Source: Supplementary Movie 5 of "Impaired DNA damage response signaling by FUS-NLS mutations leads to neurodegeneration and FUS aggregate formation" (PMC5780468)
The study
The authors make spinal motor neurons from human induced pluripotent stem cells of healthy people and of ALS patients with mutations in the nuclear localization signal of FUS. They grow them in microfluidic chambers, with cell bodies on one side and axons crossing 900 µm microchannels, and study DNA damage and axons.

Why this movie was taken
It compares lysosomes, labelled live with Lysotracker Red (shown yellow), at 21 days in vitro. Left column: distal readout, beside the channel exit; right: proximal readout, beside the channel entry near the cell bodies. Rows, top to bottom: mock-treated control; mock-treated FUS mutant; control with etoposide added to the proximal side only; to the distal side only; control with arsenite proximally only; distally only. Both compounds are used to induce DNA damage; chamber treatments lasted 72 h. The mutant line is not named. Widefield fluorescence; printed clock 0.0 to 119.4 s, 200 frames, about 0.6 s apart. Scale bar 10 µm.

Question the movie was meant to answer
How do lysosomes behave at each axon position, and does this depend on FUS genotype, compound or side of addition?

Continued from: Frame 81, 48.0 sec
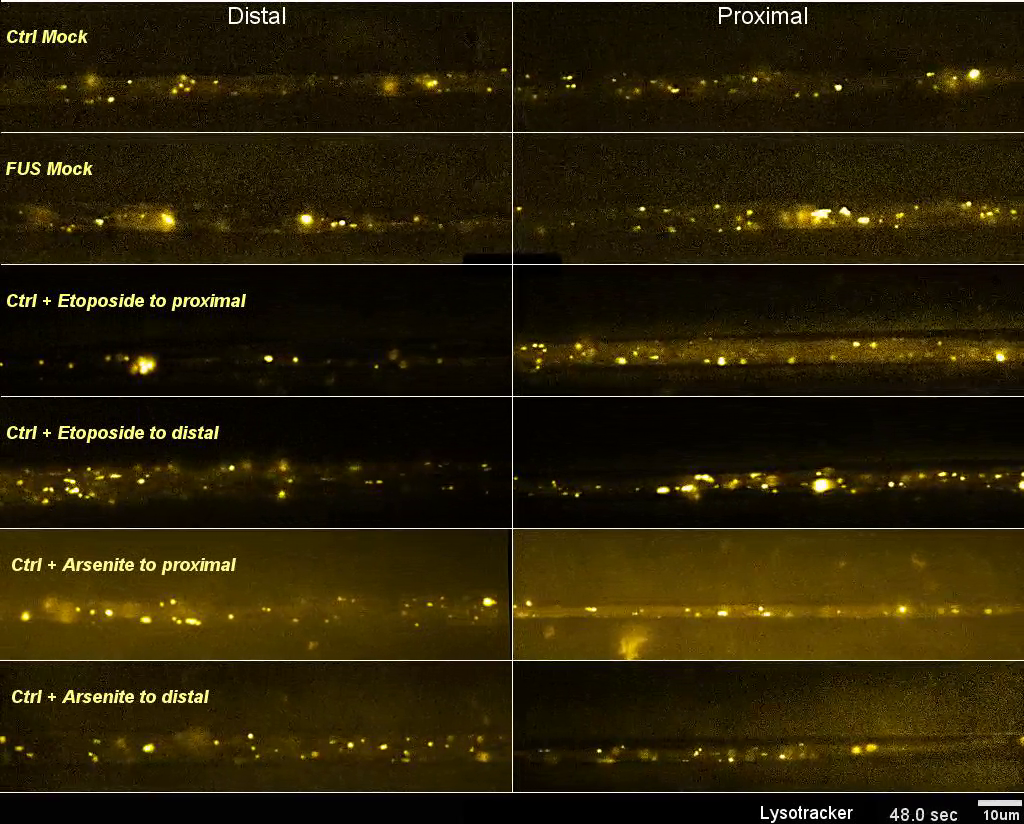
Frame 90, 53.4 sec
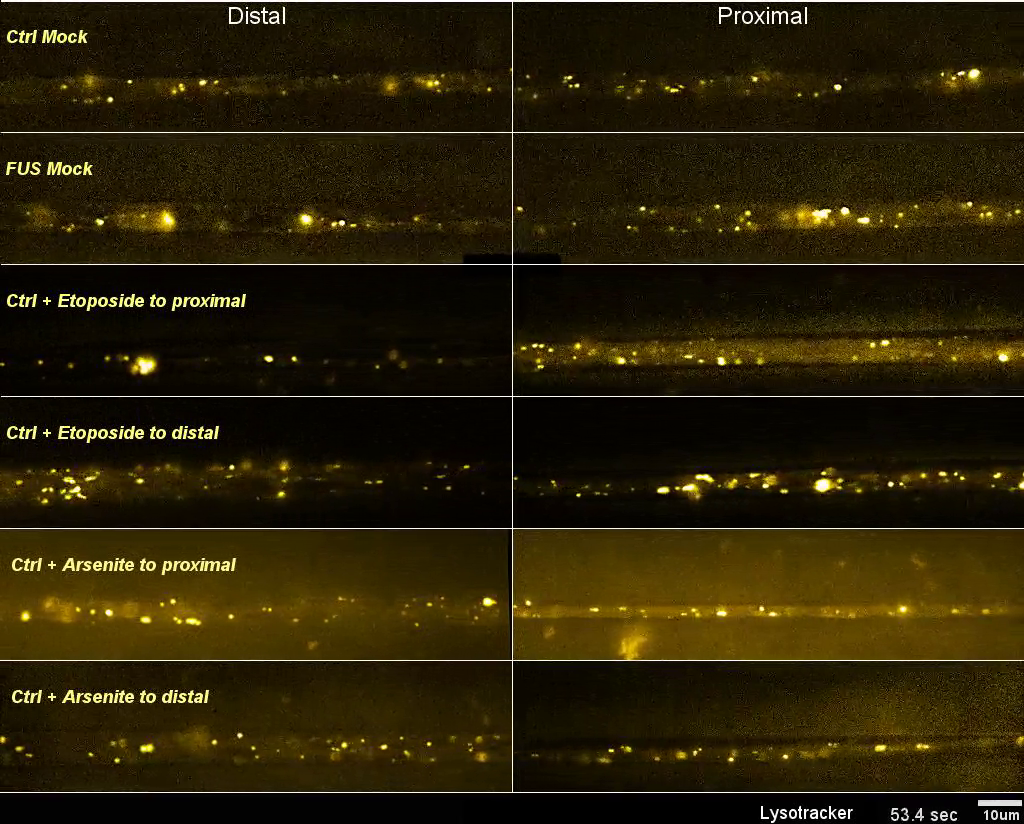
After distal arsenite, motors pull apart the doublet in the proximal axon. The leading acidic body covers about 11–12 µm in 5.4 s, at first close to 3 µm/s, then hesitates briefly before running on. Its companion creeps at first, then follows for about 5–6 µm in all. Such uncoupled progress means the two cargoes were not fused or firmly tethered, so the encounter was probably one lysosome catching another on a shared or adjacent track. Distal drug exposure has evidently left long-range transport working upstream.

Near the proximally etoposide-treated cell bodies, a small lysosome appears to approach the stationary neighbour by about 7 µm, mostly early in the interval, then slows short of it. After proximal arsenite, one small lysosome near the entry keeps running for about 11 µm while the earlier traveller rests beside a parked one. Small lysosomes spread out of a cluster in distal control axons and rearrange in axons directly exposed to etoposide.

Distal lysosomes after proximal etoposide or arsenite hold position, as do the large distal FUS mutant bodies. Nearly a minute of this strengthens the case for a persistent defect confined to the distal segment.

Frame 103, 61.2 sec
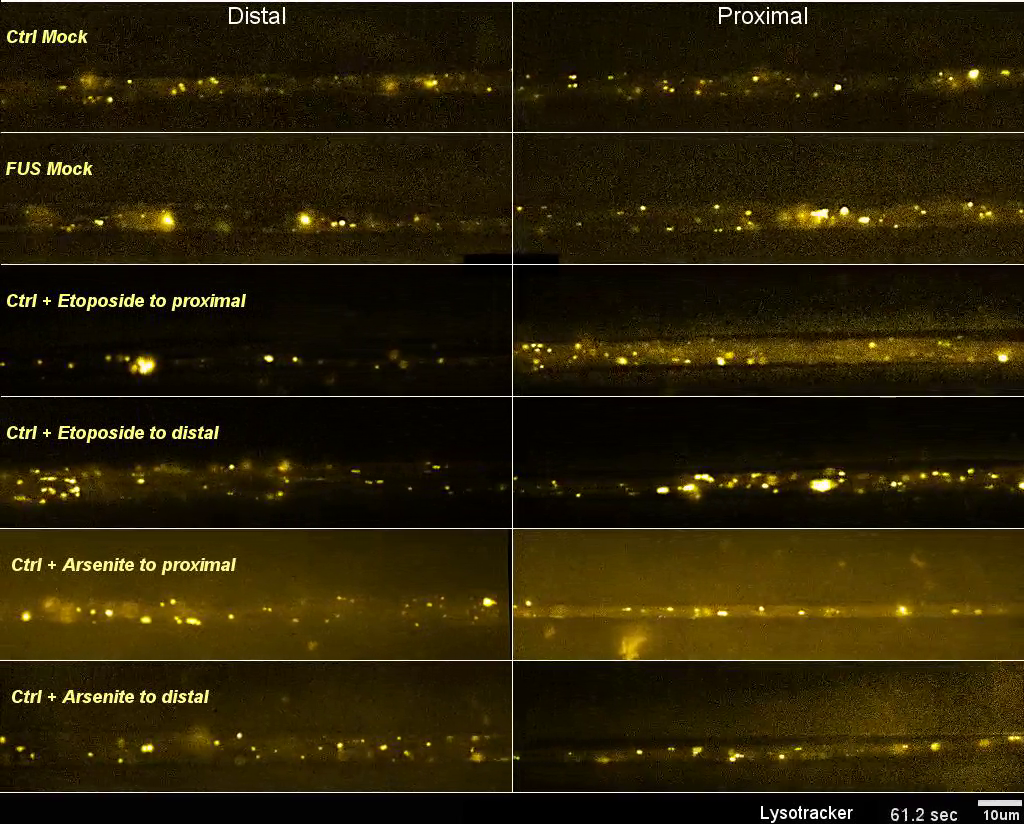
After distal arsenite, motors carry the two formerly paired acidic bodies farther along the proximal axon in the same direction, each at its own pace. The trailing body advances about 12 µm at a fairly even 1.5 µm/s, with one brief hesitation, and stops near 61 s. The leader covers about 21 µm in bursts separated by two short pauses, the last burst reaching about 3 µm/s. Such fast phases between stops fit processive motor runs interrupted by disengagement or docking. A shared direction suggests similarly polarised tracks, probably with the same type of motor dominating.

Near the proximally etoposide-treated cell bodies, a close pair separates as one member runs about 6 µm on past the stationary neighbour and the other creeps back 2 µm, so these too were separate cargoes. After proximal arsenite, the paused traveller near the entry restarts and covers about 7 µm. Control lysosomes disperse from small groups near the entry, and directly etoposide-exposed distal axons keep redistributing theirs.

The distal lysosomes after proximal etoposide or arsenite remain parked, as do the large distal FUS mutant bodies. Upstream of the immobile segments in both treated conditions, motors still work, so the defect is regional, not axon-wide.

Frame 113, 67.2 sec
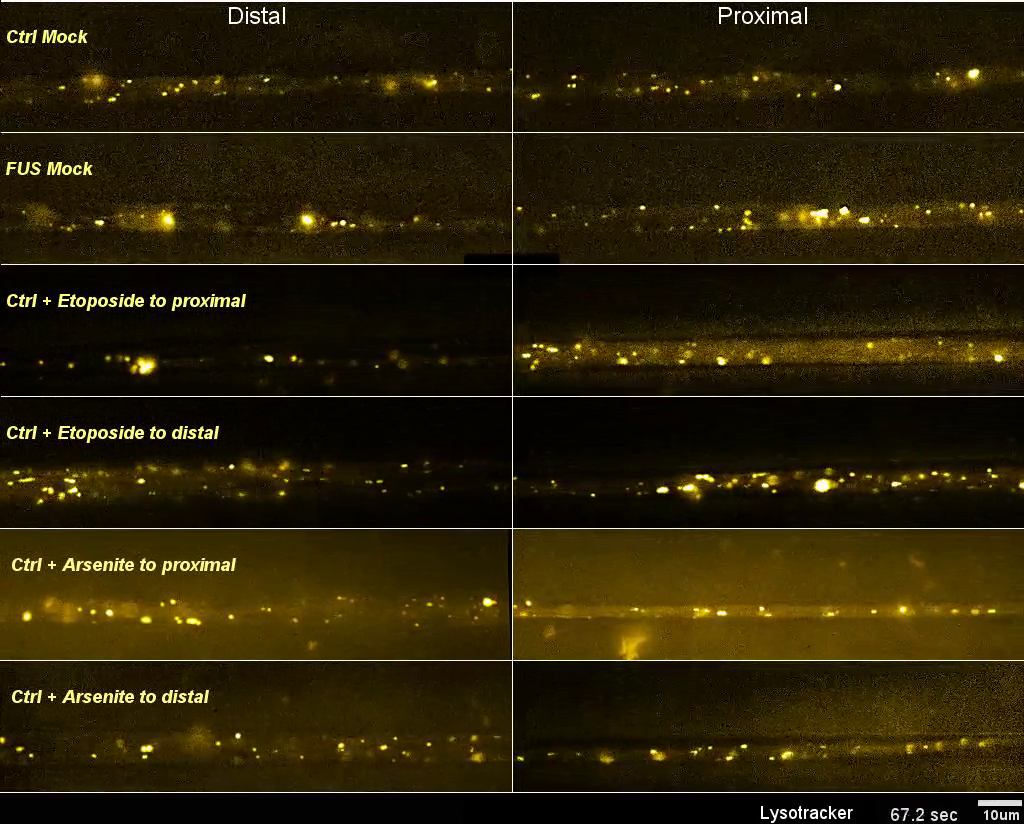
Motors near the proximally arsenite-treated cell bodies keep lysosomes running in both directions. The long-distance traveller advances about 7 µm more, another lysosome covers some 6 µm at about 1 µm/s to reach stationary neighbours, and a third enters and runs about 8 µm the opposite way. Traffic here resembles that in proximal control axons. Distal lysosomes of that condition remain parked, as do those after proximal etoposide apart from slight rearrangement beside the bright body. In both proximally treated conditions, then, motility survives near the exposed somata and fails far from them.

FUS mutant axons likewise keep the large distal bodies fixed, yet near the entry small lysosomes gather into a tighter group, probably at a temporary stopping site. Lysosomes redistribute in both control segments, in directly etoposide-exposed distal axons and in proximal axons after distal arsenite, where crowding now prevents following the earlier travellers.

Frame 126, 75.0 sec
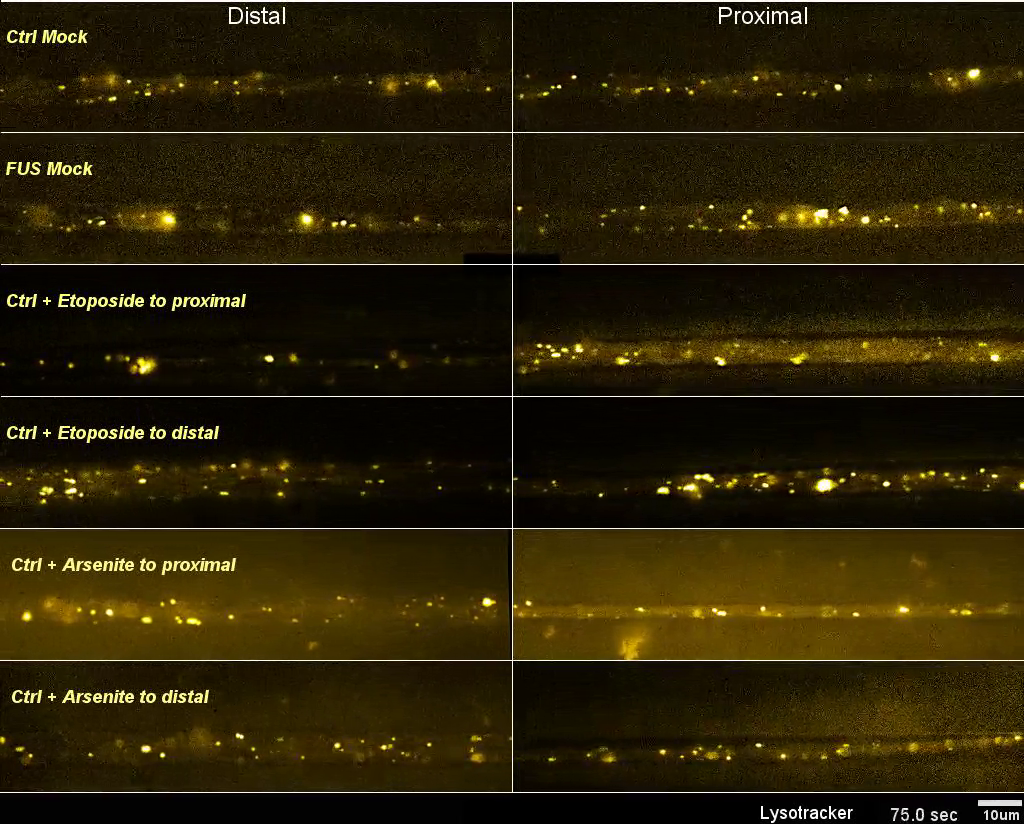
Motors near the proximally etoposide-treated cell bodies speed up a cargo that had been almost still. An acidic body barely creeps for about the first 3 s, then travels some 6 µm away from its stationary neighbour at about 1.7 µm/s. Another lysosome leaves a creeping state and runs about 12 µm the opposite way at close to 2 µm/s. The change from near rest to a sustained run shows that stillness here can be reversible, probably because motors re-engage or a tether lets go. Small lysosomes also gather at one end of this segment.

In the distal axons of the same condition, the bright body keeps its place and its several resolvable lobes, which were already present at the start. It is therefore more likely a cluster of lysosomes than one swollen organelle, and it shows no net travel, which fits lost long-range transport.

After proximal arsenite, lysosomes near the entry keep running: one covers about 16 µm at 2 µm/s, and the long-distance traveller adds about 6 µm. Distal ones stay parked. FUS mutant axons again rearrange small proximal lysosomes around fixed large distal bodies. Control and distally treated axons keep redistributing theirs.

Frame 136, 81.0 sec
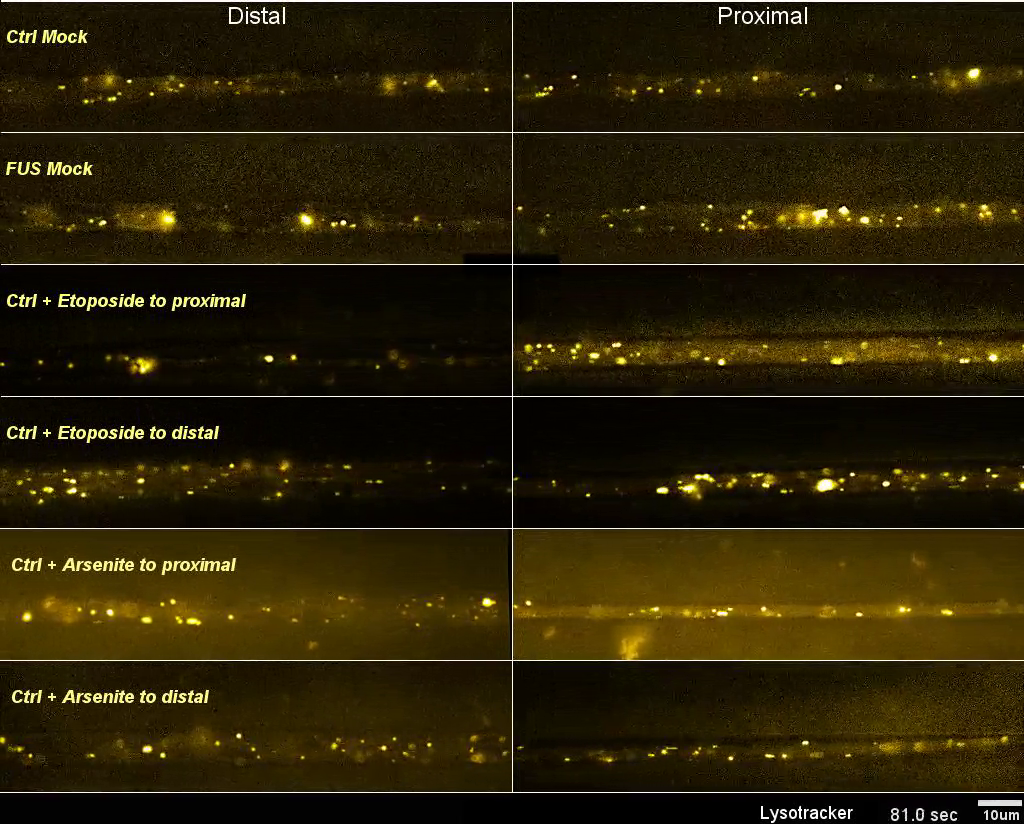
Near the proximally etoposide-treated cell bodies, motors run cargoes in both directions. One acidic body, probably the one that sped up earlier, rests for about 3 s and then covers 8–9 µm farther from its stationary neighbour at a steady, nearly 3 µm/s. A smaller lysosome meanwhile passes a parked bright body farther along, emerging on its other side and running 6–7 µm the opposite way, slightly faster. The parked body stays behind, so it is neither dragged along nor an obstacle. Both motor polarities therefore seem to work here, though the cargoes may be in different axons. In the distal axons of the same condition, the cluster and its neighbours remain parked.

After proximal arsenite, a loose pair near the entry closes up and creeps 3–4 µm, far slower than these runs, while a fainter lysosome in the same segment travels about 10 µm at nearly 2 µm/s. Distal ones stay put. After distal arsenite, a proximal lysosome appears to start slowly, then travels about 10 µm, again showing preserved transport upstream. FUS mutant axons keep their large distal bodies fixed, with small proximal rearrangements.

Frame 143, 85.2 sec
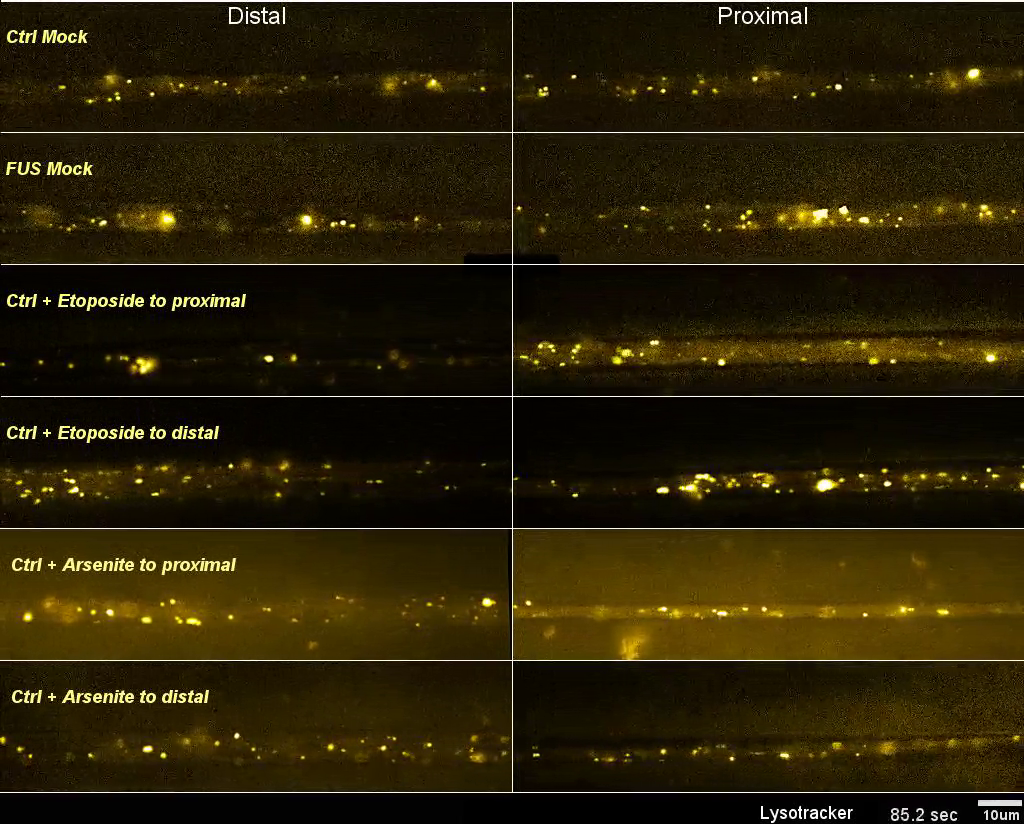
Near the proximally etoposide-treated cell bodies, motors drive two cargoes toward each other. The larger acidic body continues about 8 µm farther from its stationary neighbour, at a fairly steady 2 µm/s. The smaller lysosome that had passed the parked bright body keeps running the opposite way, covering roughly 15 µm in 3 s (about 5 µm/s). They end close together, too close to tell whether they will pass or dock. These long runs strengthen the evidence that both motor directions work here, though adjacent axons could be involved.

In the distal axons of that condition, a small punctum starts to leave one of the parked lysosomes beside the cluster just before 85 s, moving about 1 µm, while the cluster itself stays put. A few cargoes there may still engage motors.

After proximal arsenite, small lysosomes near the entry advance 3–4 µm in one direction and another creeps 2 µm back, while distal ones stay parked. After distal arsenite, a proximal lysosome rests for about 2 s, then appears to run 6–7 µm. The large distal FUS mutant bodies remain fixed.

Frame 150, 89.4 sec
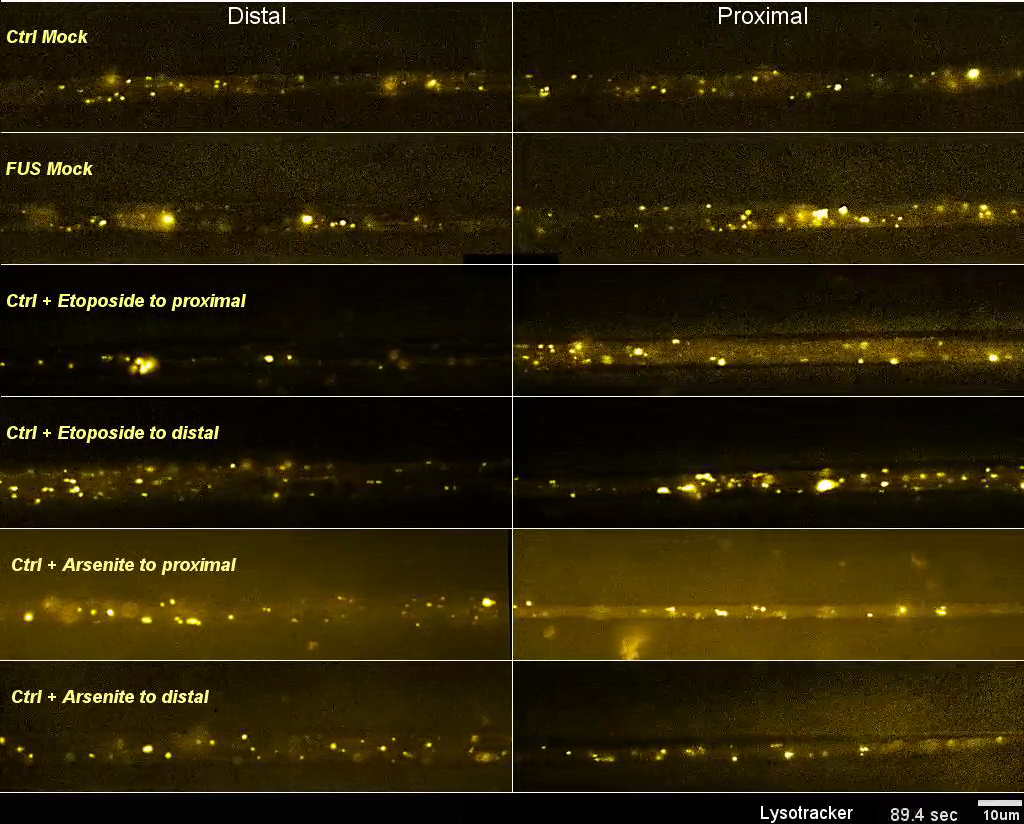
Near the proximally etoposide-treated cell bodies, the two converging cargoes meet, overlap for about a second and pass each other. The small lysosome comes out on the far side and the larger body keeps its course, so by 87.6 s they lie some 7 µm apart and have not fused. Their different sizes make a reversal unlikely, and separate tracks in the bundle would explain the easy passage. Both then rest, as if motors had disengaged or the organelles had docked. Two bright bodies farther along appear to advance 4–5 µm past a fixed neighbour, so this is not bulk axon drift.

In the distal axons of that condition, the small punctum that left its neighbour runs about 4 µm at roughly 1 µm/s, pauses about a second at another parked lysosome, and then emerges beyond it. Such a run shows that usable tracks remain in this largely silent segment.

After proximal arsenite, a lysosome near the entry leaves a bright parked body and runs about 7 µm to another parked group, at close to 2 µm/s, while the distal ones stay parked. The large distal FUS mutant bodies also remain fixed, with small lysosomes rearranging near the entry.

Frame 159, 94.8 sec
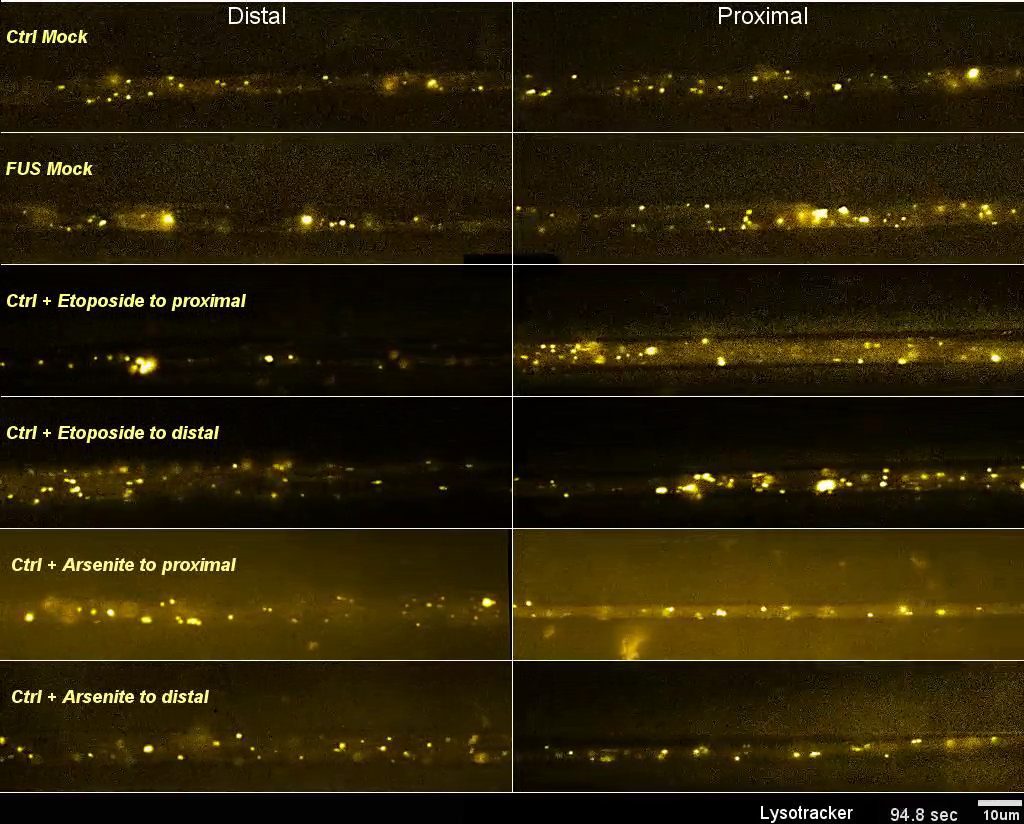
Near the proximally arsenite-treated cell bodies, two lysosomes leave a parked group in opposite directions. One is the recent arrival, which hardly pauses: it runs on for about 8 µm after 90 s, averaging close to 1.8 µm/s. The other emerges from the group itself and travels 6–7 µm the other way, reaching the bright stationary body. A dimmer member stays behind, so this was a stopping site holding separate cargoes, which some lysosomes simply pass. Both motor directions are clearly available here after arsenite, while distal lysosomes in that condition remain parked.

In the distal axons after proximal etoposide, the small punctum that left its neighbour beside the cluster moves about 2 µm more and parks at about 90.6 s, some 7 µm from where it began. It stays there for the rest of this interval. Some cargoes there can still run briefly, but the cluster and the other puncta remain fixed. Near those exposed somata, one lysosome appears to advance about 7 µm. The large distal FUS mutant bodies again hold position.

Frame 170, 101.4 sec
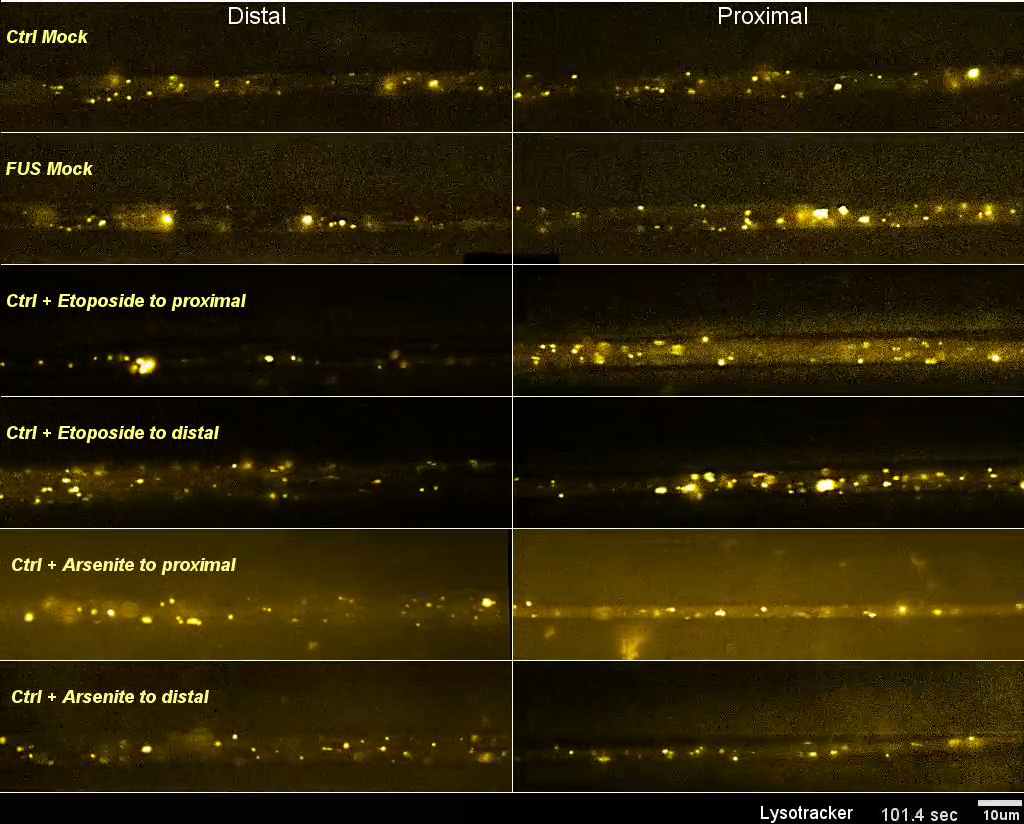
After distal arsenite, motors bring two lysosomes together in the proximal axon. One advances about 10 µm, mostly within the first 4 s, while another approaches it by about 7 µm from the opposite side. They meet at about 99 s, slow, and lie a few micrometres apart, so they have met without visible fusion. Opposed runs again imply that both motor directions work upstream of the exposed axon, though neighbouring axons may be involved.

Near the proximally arsenite-treated cell bodies, the lysosome that had reached the bright stationary body passes it and runs on, covering about 8 µm at 1.3 µm/s in all. By about 100 s it forms a close doublet with a parked neighbour. Its contact with the bright body was therefore only a passage. Distal lysosomes there stay parked.

Near the proximally etoposide-treated somata, a body advances about 6 µm unevenly between fixed neighbours, while the distal cluster holds position. The large distal FUS mutant bodies also remain fixed, as small lysosomes redistribute in control axons.

